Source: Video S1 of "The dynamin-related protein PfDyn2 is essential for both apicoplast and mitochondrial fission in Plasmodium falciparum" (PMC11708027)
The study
The authors put the dynamin-related protein PfDyn2 under control of a small molecule, anhydrotetracycline (aTc; protein made with aTc, depleted without it), and film blood-stage parasites growing inside human red blood cells to ask what PfDyn2 does.

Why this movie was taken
It is the PfDyn2-sufficient (+aTc) condition, for comparison with depleted parasites. The line is PfDyn2-3HAapt-ACPL-mRuby: the red fluorescent protein mRuby is sent into the apicoplast, a plastid-like organelle, by the ACP leader sequence. The signal appears green here, presumably a display colour; the match to Video S1 rests on the caption and file order. Left panel: fluorescence over transmitted light; right panel: apparently the same fluorescence alone. It is a 3D rendering of Airyscan confocal stacks of schizonts (the dividing stage), taken every 20 min in sessions of 13 h; the file has more frames than that interval would give. Small clock at top right, hard to read; scale bar apparently 1 µm. Signal from other parasites may enter at the edges.

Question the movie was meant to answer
How do the shape, number and arrangement of apicoplast structures change over time when PfDyn2 is present?

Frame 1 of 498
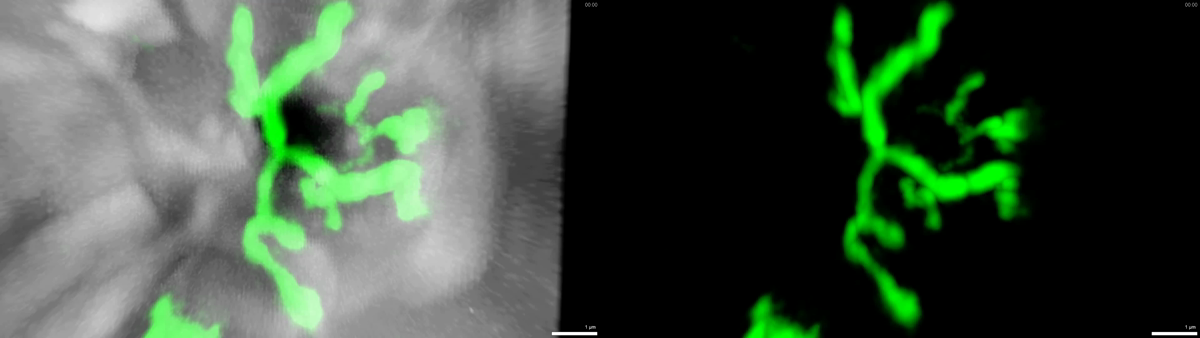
The parasite is a schizont inside a red blood cell, and its single apicoplast has grown into a branched network that does not yet look divided into merozoite-sized units. mRuby carried in by the ACPL leader fills the organelle's lumen, so the signal traces its shape: thick tubules meet at junctions and end in blunt tips, arching around a dark area that is probably the digestive vacuole, where hemozoin crystals absorb the transmitted light. A few thinner, fainter pieces on one side may be separate or joined by necks too fine to resolve. The patch at the lower edge probably belongs to a neighbouring parasite.

From other work, this four-membraned plastid supplies isoprenoid precursors and cannot be made anew, so every daughter merozoite must inherit one. It elongates and branches while nuclei multiply, then divides late in schizogony, around when daughter cells are partitioned. It lacks the FtsZ ring that many plastids use to divide, and dynamin-related proteins, which assemble around membranes and constrict them using GTP, are candidates for the cutting step.

Here aTc keeps PfDyn2 present. The movie therefore tests whether this network resolves into separate apicoplasts, and in what order, as the reference for depleted parasites.

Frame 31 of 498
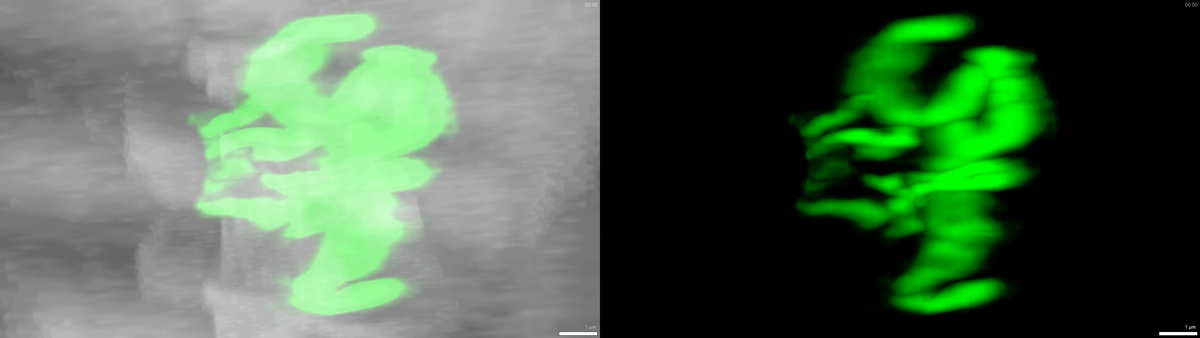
The apicoplast has not visibly changed: its branches shift together as one rigid body while the clock still appears to read 00:00, so this is one stack being turned, with no growth or fission to report. Its apparent swelling and merging come from overlapping arms and poorer resolution along the depth axis.

The side view does show how the organelle fills the schizont. Its branches reach through the parasite's depth, and an arm that looked straight is really a hook. The finer pieces lie at a different depth from the thick trunk, several extending as slender tubules on the opposite side. This supports a three-dimensional network, probably wrapping around the digestive vacuole and reaching toward the many nuclei, which are unlabelled here. Such a spread could place plastid near each future merozoite before cutting begins. Whether every fine piece joins the trunk remains unresolved, so some could already be separate.

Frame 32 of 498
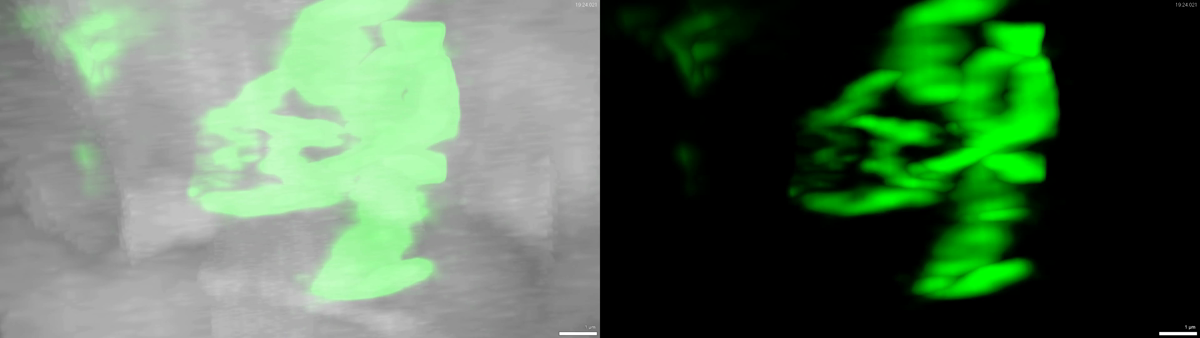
The apicoplast remains a branched network through the first real time step: the clock reads about 19 min, matching the 20 min interval. Its broad plan persists, with thick arms along one side of the schizont, a lower foot-like branch and finer tubules reaching the opposite side. No clear set of separate, merozoite-sized pieces has appeared, so wholesale division has not begun.

Seen side-on, the thick trunk and its apparent loop are probably several arms stacked and smeared along depth, so they show neither a closed ring nor swelling. A long arm now slants from the trunk's base toward the finer tubules. The organelle is probably being remodelled or carried along as the schizont's contents shift, but tilting of the parasite could produce part of this, and neither fusion nor growth is established. Several thick arms end in flat faces where the imaged volume stops, so these are not cut ends and a little of the network may lie outside the stack. The separate signal off to one side probably belongs to a neighbouring parasite.

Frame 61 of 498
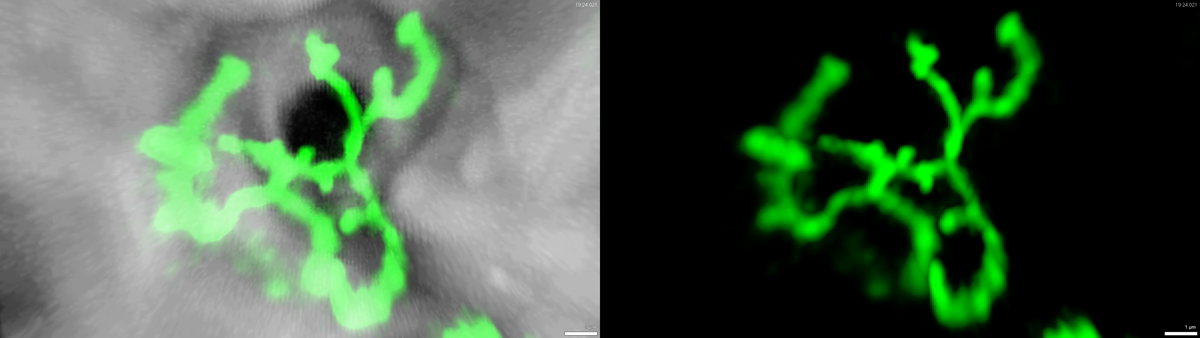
The apicoplast is still a widely branched network. The clock stays at about 19 min, so this is one stack turned on to a face-on view, apparently from the side opposite the first one because a neighbouring parasite's plastid has swapped sides, and no growth or fission can be read from the changing outline. Slender tubules run beside the dark body, probably hemozoin in the digestive vacuole, and carry short side buds and knobbed tips. The arms reach into different parts of the schizont and appear linked through central junctions, with no set of merozoite-sized pieces. The side arm joins the central arc through a continuous thick tubule that holds as the view turns, so it is probably part of the same organelle.

From this side the upper part of the network is two diverging branches. The ring at the lower end may be overlap, since the oblique views show a gap between its hooked tip and the neighbouring arm.

The buds could be growing branches, and the thin stretches possible future cutting sites, but neither is shown. Faint pieces at another depth may still be separate.

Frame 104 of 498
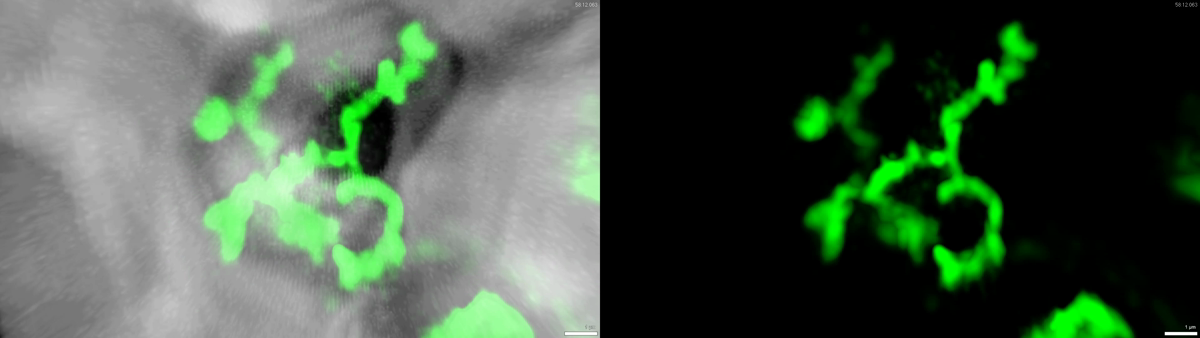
The apicoplast is being rearranged, and its side arm may be parting from the rest, although no merozoite-sized set has formed. The clock advances by two 20 min steps, to about 58 min, and the view holds still within each step, so these changes occur between time points, though the parasite could also have rolled.

In the first step, the thick tubule joining the side arm to the central arc is replaced by a dim contact, the slender tubule that reached toward that arm is lost from view, and the lower loop rounds up. In the second, the knobbed branch beside the hemozoin is no longer distinct, leaving only faint specks that could be noise, and the loop opens into a hook. The side arm now shows a rounded body beside a thin, forked tubule. The signal along its weakest link has fallen from about half the arm's brightness at 19 min to about a quarter and then below a tenth.

The network is also more compact, and its upper arm alternates between swellings and narrow stretches. Retraction, bending out of the plane or early scission could each contribute. The side arm is the best candidate for a separated piece, but a thin neck could still join it, and constriction by PfDyn2 cannot be seen here.

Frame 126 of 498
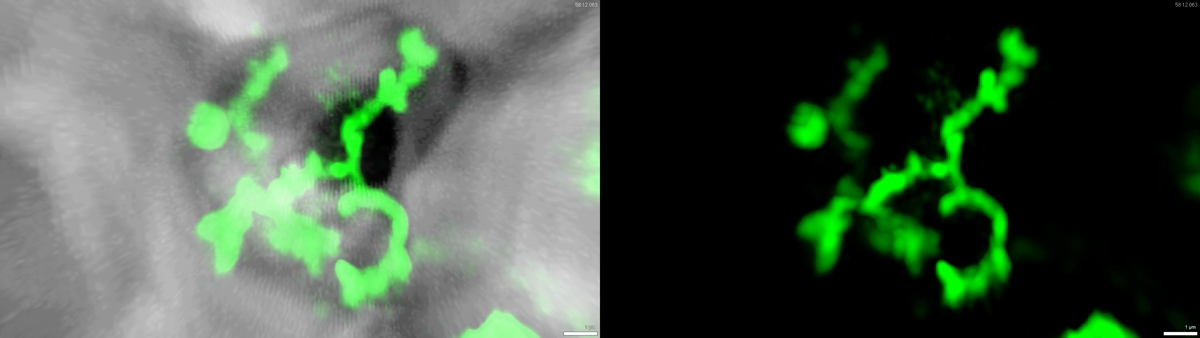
The apicoplast has not measurably changed. The clock still appears to read about 58 min and all the branches shift smoothly together, so this is the same stack being tilted slightly, with no growth, retraction or fission to report.

The tilt does help show what is joined to what. The hooked loop slides away from the hazy central mass, so these two lie at different depths and their closeness there is not a junction. The loop still meets the upper arm beside the hemozoin, and from that junction an arc runs to the foot-like branch through a rounded bead with dimmer, thinner stretches on either side. The foot's contact with the arc also looks narrower from this angle. If these thin stretches are real necks, they are plausible future scission sites, but uneven lumen filling or blur could look the same.

The side arm's round body and forked tubule still show no clear link to the network, which keeps them a candidate separate piece without proving it.

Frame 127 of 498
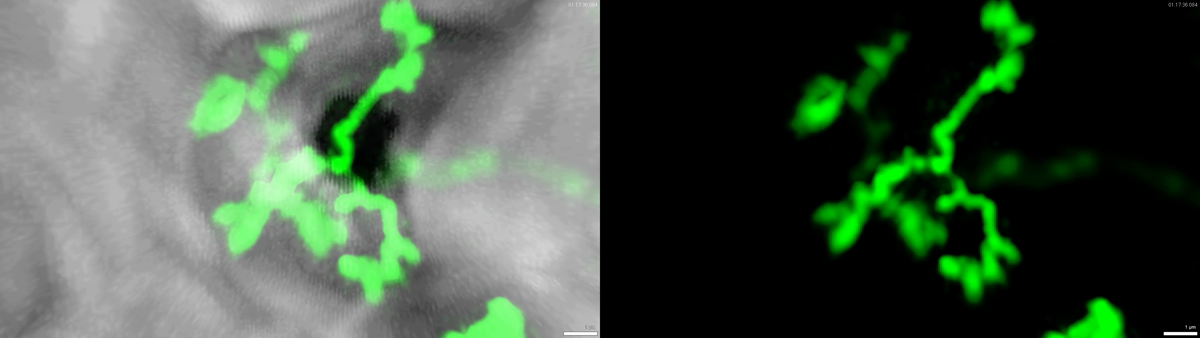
The apicoplast stays one broad branched network through another 20 min step (the clock reads about 1 h 17 min), but parts of it are becoming thinner and more beaded. The upper arm is now slender and kinked where it passes the hemozoin, with swellings kept toward its tip. The hooked loop has grown thinner and more angular, with short knobs, and meets the arm through a narrow neck that has dimmed to about half its previous brightness. The arc beside that junction carries two beads with fainter stretches between them. Lumen is probably being redistributed into swellings, possibly a prelude to division, though tilt could mimic some thinning and no cut is seen.

The side arm is still joined to the arc by no more than a faint trail, below a tenth of the arm's own brightness as in the last step, so it may be separate or held by a very thin thread; overlap or blur could also produce the trail. The hazy central mass now looks like a lobe branching off the arc. The faint streak beyond the hemozoin runs outside the parasite, so it is probably not part of this apicoplast.

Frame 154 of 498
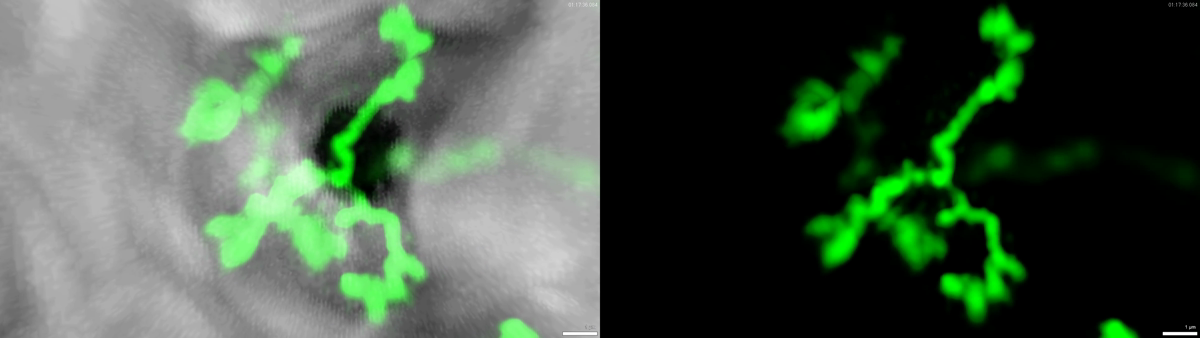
The apicoplast has not measurably changed: the clock still appears to read about 1 h 17 min, and all its branches shift smoothly together before coming to rest, so this is the same stack being slightly reoriented. No growth, retraction or scission can be read from it.

The new angle does support the earlier reading of a thinning, beaded network. The dim neck joining the hooked loop to the upper arm persists, as do the beads along the arc, so they are probably real variations in tubule width or lumen filling and not chance overlaps. Such necks would be plausible sites for later cutting, though mRuby reports only the lumen and cannot show whether PfDyn2 is there.

The side arm's rounded body now shows a dimmer centre, perhaps a curled tubule or a flattened lobe. The trail from its tubule toward the arc remains faint and patchy, so whether the side arm is still joined to the network stays unresolved.

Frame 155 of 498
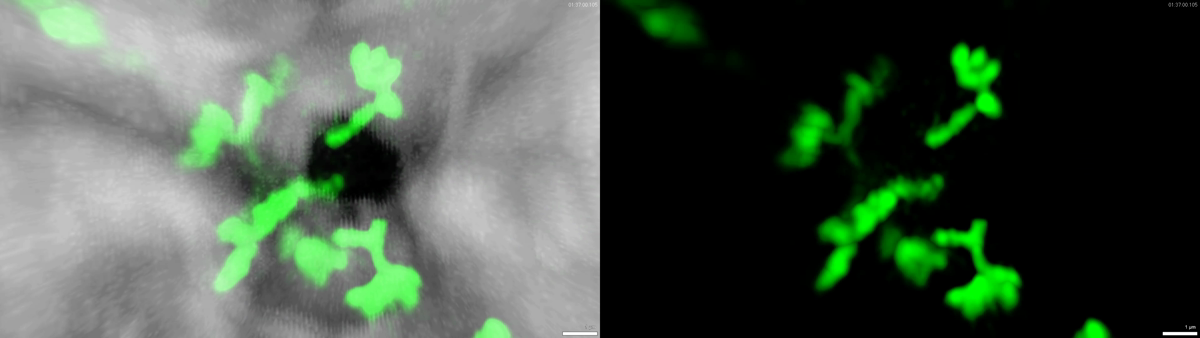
The apicoplast now appears to come apart at its centre, the strongest sign of division so far. Over one 20 min step (the clock reads about 1 h 37 min), the upper arm, beaded arc and hooked loop, which had met beside the hemozoin, are each left with a free end and clear gaps between them, and the largest connected piece falls from most of the visible plastid to about a third. The loop is lost from the junction at the neck that had dimmed one step earlier, which supports such necks as cutting sites, but the upper arm's link had shown no such dimming. The hazy lobe also looks detached from the arc.

These pieces are still large and lobed: the upper arm ends in a cluster of swellings and the loop has become a stubby, forked body. The network is therefore probably splitting first into several multi-lobed branches, each needing further cuts. Fixed schizonts suggest the same order, a primary fission that leaves some merozoites sharing plastid and later cuts that separate them (PMC10727503). PfDyn2 may drive this scission, but it is not visible here. Rotation, necks too thin to resolve, or light absorption by hemozoin could hide remaining links. The side arm's faint trail toward the arc persists, leaving its connection unsettled.

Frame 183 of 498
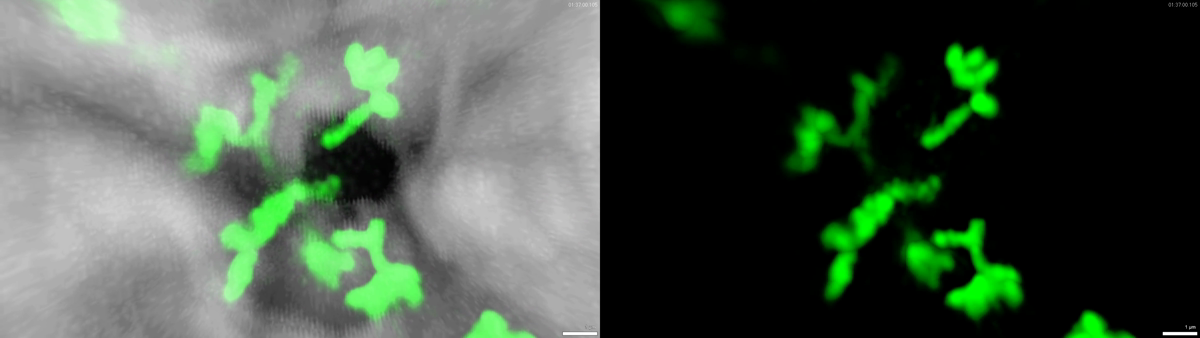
The apicoplast has not measurably changed: the clock still appears to read about 1 h 37 min, and all the pieces shift smoothly together, so this is the same stack tilted slightly, with no new scission to report.

The tilt does support the last note's reading of a split network. The gaps between the upper arm, beaded arc and forked loop persist beside the hemozoin, so they are less likely to be a trick of one viewing angle, though unresolved necks remain possible. The arc still carries a row of swellings, and its foot still meets it at a pinched waist, a plausible later cutting site. The hazy lobe slides toward the loop's short arm, placing them at different depths, and its fainter part passes behind its brighter part, so it extends in depth.

The side arm's rounded body and forked tubule appear joined by a thin bridge, making them probably one branched piece. Its trail still fades before clearly reaching the arc.

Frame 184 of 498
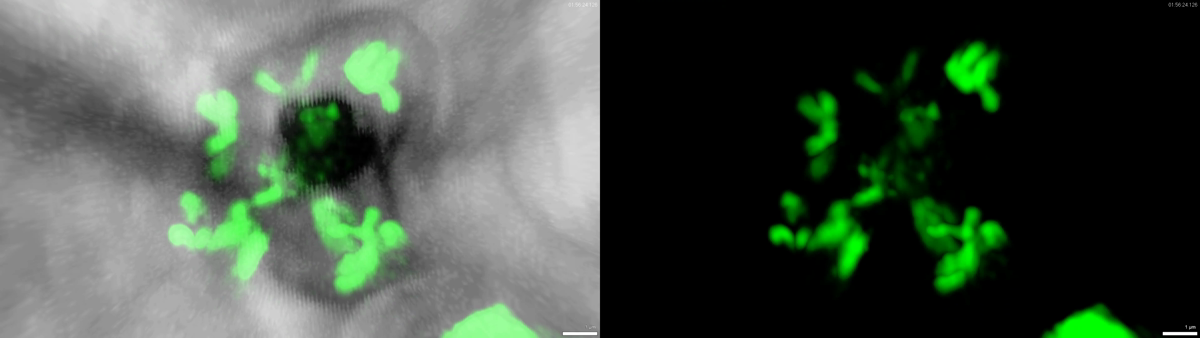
The apicoplast appears to be breaking down further, from a few large branches into smaller pieces set around the hemozoin, which supports the earlier reading of a network that split at its centre. Over one 20 min step (the clock appears to read about 1 h 56 min), the side arm loses its thin bridge, leaving a beaded body apart from two short, faint rods. The arc's inner end is now a short rod, barely touching or just separated from the rest, while its outer part has become a cluster with small rounded knobs beyond it.

The upper arm has lost its long shaft and is now a compact, lobed clump. The shaft may have retracted, been cut or turned along depth; the dim patch over the hemozoin could be part of it. The forked piece keeps its fork, and its lobes are better defined, so cutting is probably uneven between branches. The parasite may also have rolled, and the faint central specks could be noise, so a piece count would be unreliable.

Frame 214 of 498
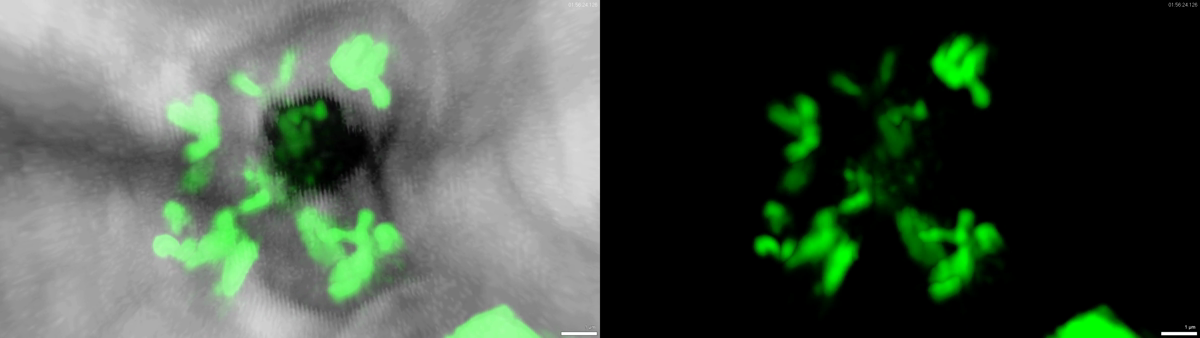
The apicoplast has not measurably changed. The clock still reads about 1 h 56 min and all the pieces shift smoothly together as the stack is tilted and then turned slightly, with no new scission to report.

The tilt supports the reading of a fragmented organelle. The two small rounded knobs stay separated by a narrow gap at every angle, and the short inner rod keeps only a dim, pinched contact with the cluster beside it, so it is either just cut or held by a very thin neck. The cluster's brightest rod shifts against the lobes beneath it and may be a separate piece at another depth.

The patch over the hemozoin keeps a lobed, hooked shape as it turns, so it is probably real plastid, dimmed by depth or absorption. It shows no visible link to the upper clump, which slightly weakens the idea that it is that arm's missing shaft. The fainter central specks remain uncertain.

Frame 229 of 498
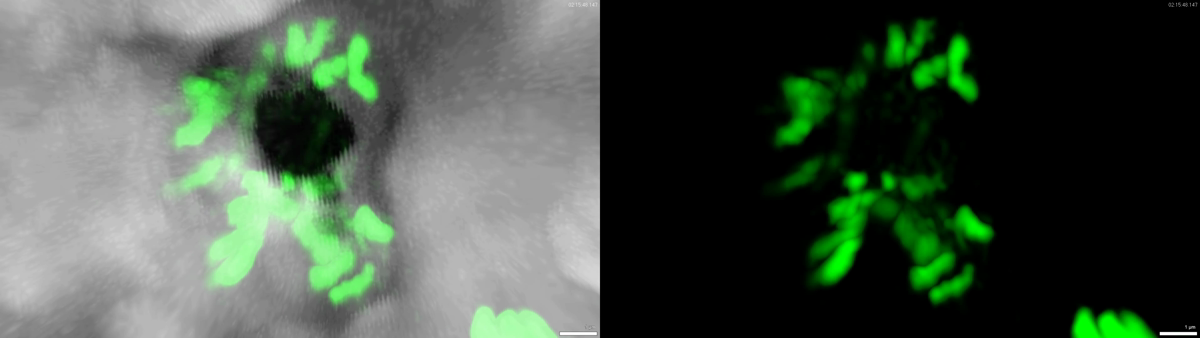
The apicoplast now looks like a set of many short, rod-like pieces arranged around the hemozoin, a further step from large branches toward merozoite-sized units. The change comes in one 20 min step (the clock reads about 2 h 16 min); afterwards the stack is only tilted. The compact upper clump has given way to several rods with gaps between them, some still touching in a V. The forked piece has become a row of short segments, the outermost almost separate, consistent with successive cuts along a branch. The lower cluster opposite it still looks continuous, so division is probably uneven, or its rods overlap.

The lobed patch over the hemozoin is gone; it may have moved, or the hemozoin may now hide it. Two faint streaks run past the hemozoin from the upper group of rods toward the lower ones, and they could be thin tubules still linking the groups, or blur from pieces behind. Many rods share one slant, so depth blur probably exaggerates their length. The neighbouring parasite's plastid also shows parallel lobes now, but it is cut off at the edge. PfDyn2 itself remains unseen, and matching each rod to a daughter cell would need a merozoite marker.

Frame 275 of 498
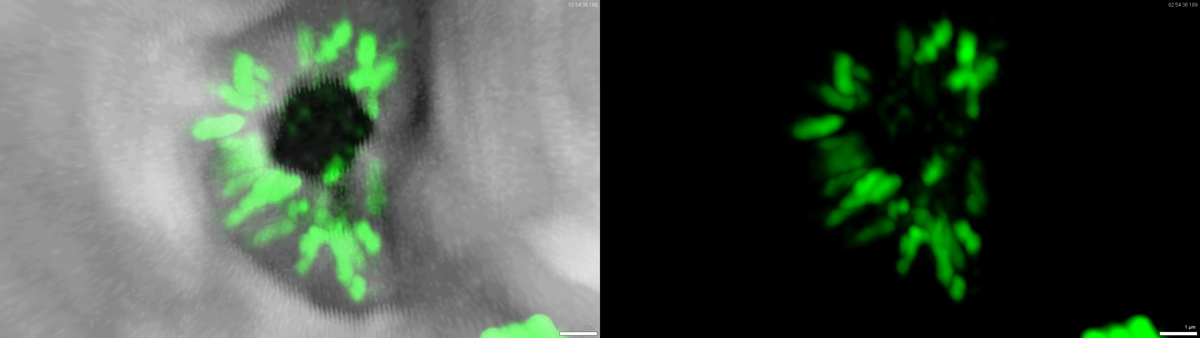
The apicoplast now looks like a crown of many short rods around the hemozoin, roughly the arrangement expected if each piece is being placed with a forming merozoite. This took two 20 min steps (the clock reads about 2 h 35 min, then 2 h 54 min). In the first, the lower cluster that had seemed continuous opens into separate rods and lobed clumps, so its division had probably lagged or been hidden by overlap. In the second, slimmer rods replace several clumps, many pointing outward from the hemozoin.

The rods point in different directions around the crown, so depth blur alone cannot explain the pattern, although parallel rods on one side may still be lengthened by it. In volume electron microscopy the apicoplast has divided by mid-segmentation and its pieces reach up into buds that are still open (PMC7302870). Pointing outward is not proof of cutting: in the PfDyn2-depleted movie, similar outward lobes stay joined at their bases in a ring around the hemozoin. The gaps between rods are what set this parasite apart. Forked, touching rods suggest some cuts are unfinished, or simply overlap. The small bright piece at the hemozoin's edge may lie at another depth. The parasite also rolled between steps, so individual rods cannot be traced or reliably counted.

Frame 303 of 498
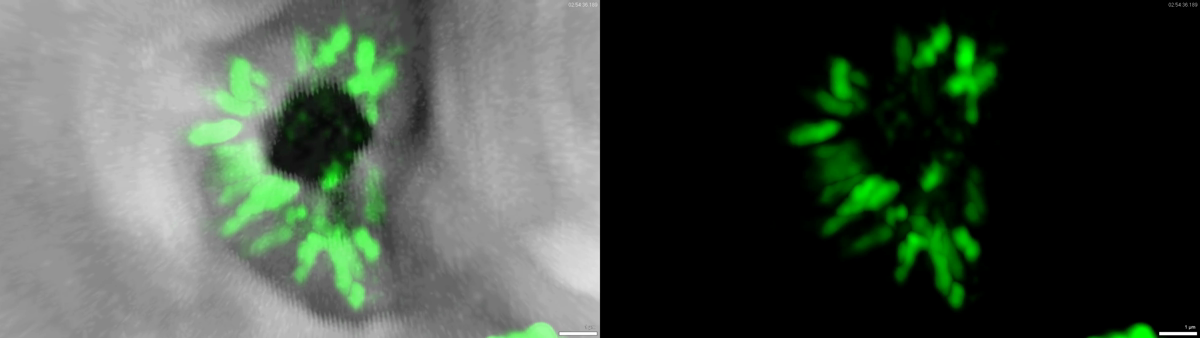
The apicoplast has not measurably changed: the clock still appears to read about 2 h 54 min, and all the rods drift smoothly together, so this is the same stack tilted slightly, with no new scission to report.

The crown of rods around the hemozoin keeps its gaps through the tilt, which modestly supports real separation between many pieces. The hazy patch on the flank beside the hemozoin now looks more like a fan of parallel streaks, so it is probably several rods overlapping along depth and not one broad, undivided lobe, though depth blur could shape the streaks too.

The lower fork stays joined at its inner end, toward the hemozoin, making it the best candidate for an unfinished cut, although two rods crossing at different depths would look similar. A thin seam persists between its longer arm and the knob at that arm's tip; this could be a completed cut or two touching pieces.

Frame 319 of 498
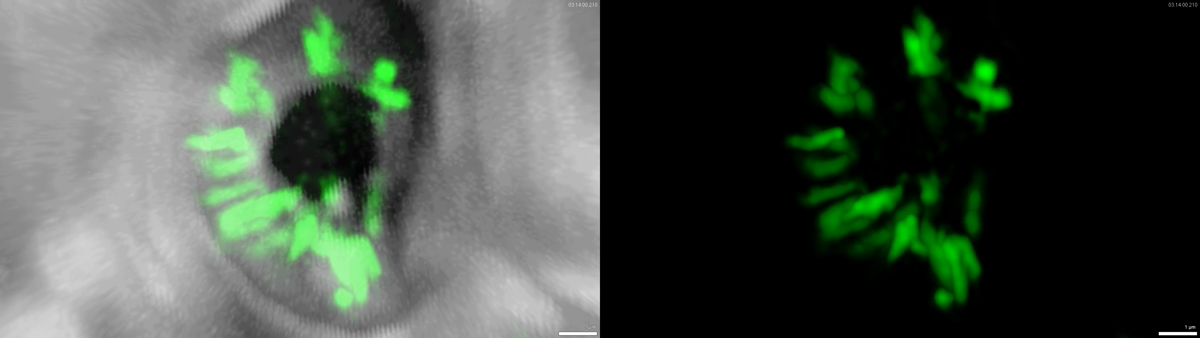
The apicoplast pieces keep their crown around the hemozoin through another 20 min step (the clock reads about 3 h 14 min), consistent with mostly divided plastids being held beside forming merozoites. The parasite changes only across that step; afterwards the same stack is tilted slightly. On the flank, the hazy fan has opened into a row of slim rods pointing outward from the hemozoin. Clear gaps separate most of them, but the two uppermost meet at their inner ends in a hairpin, which could be an unfinished cut or two touching plastids. This supports the last note's reading of several overlapping rods, although new cuts or a roll of the parasite could also have revealed them.

Above the hemozoin, the pieces now sit in three well-spaced, lobed groups, probably several plastids packed together or pieces not yet fully cut. The lower fork has closed into a dense bundle of near-parallel rods, so its unfinished cut can no longer be judged. A round knob beside the bundle's tip shows only a narrow gap or neck. Merozoite boundaries are unlabelled, so one plastid per daughter remains an inference.

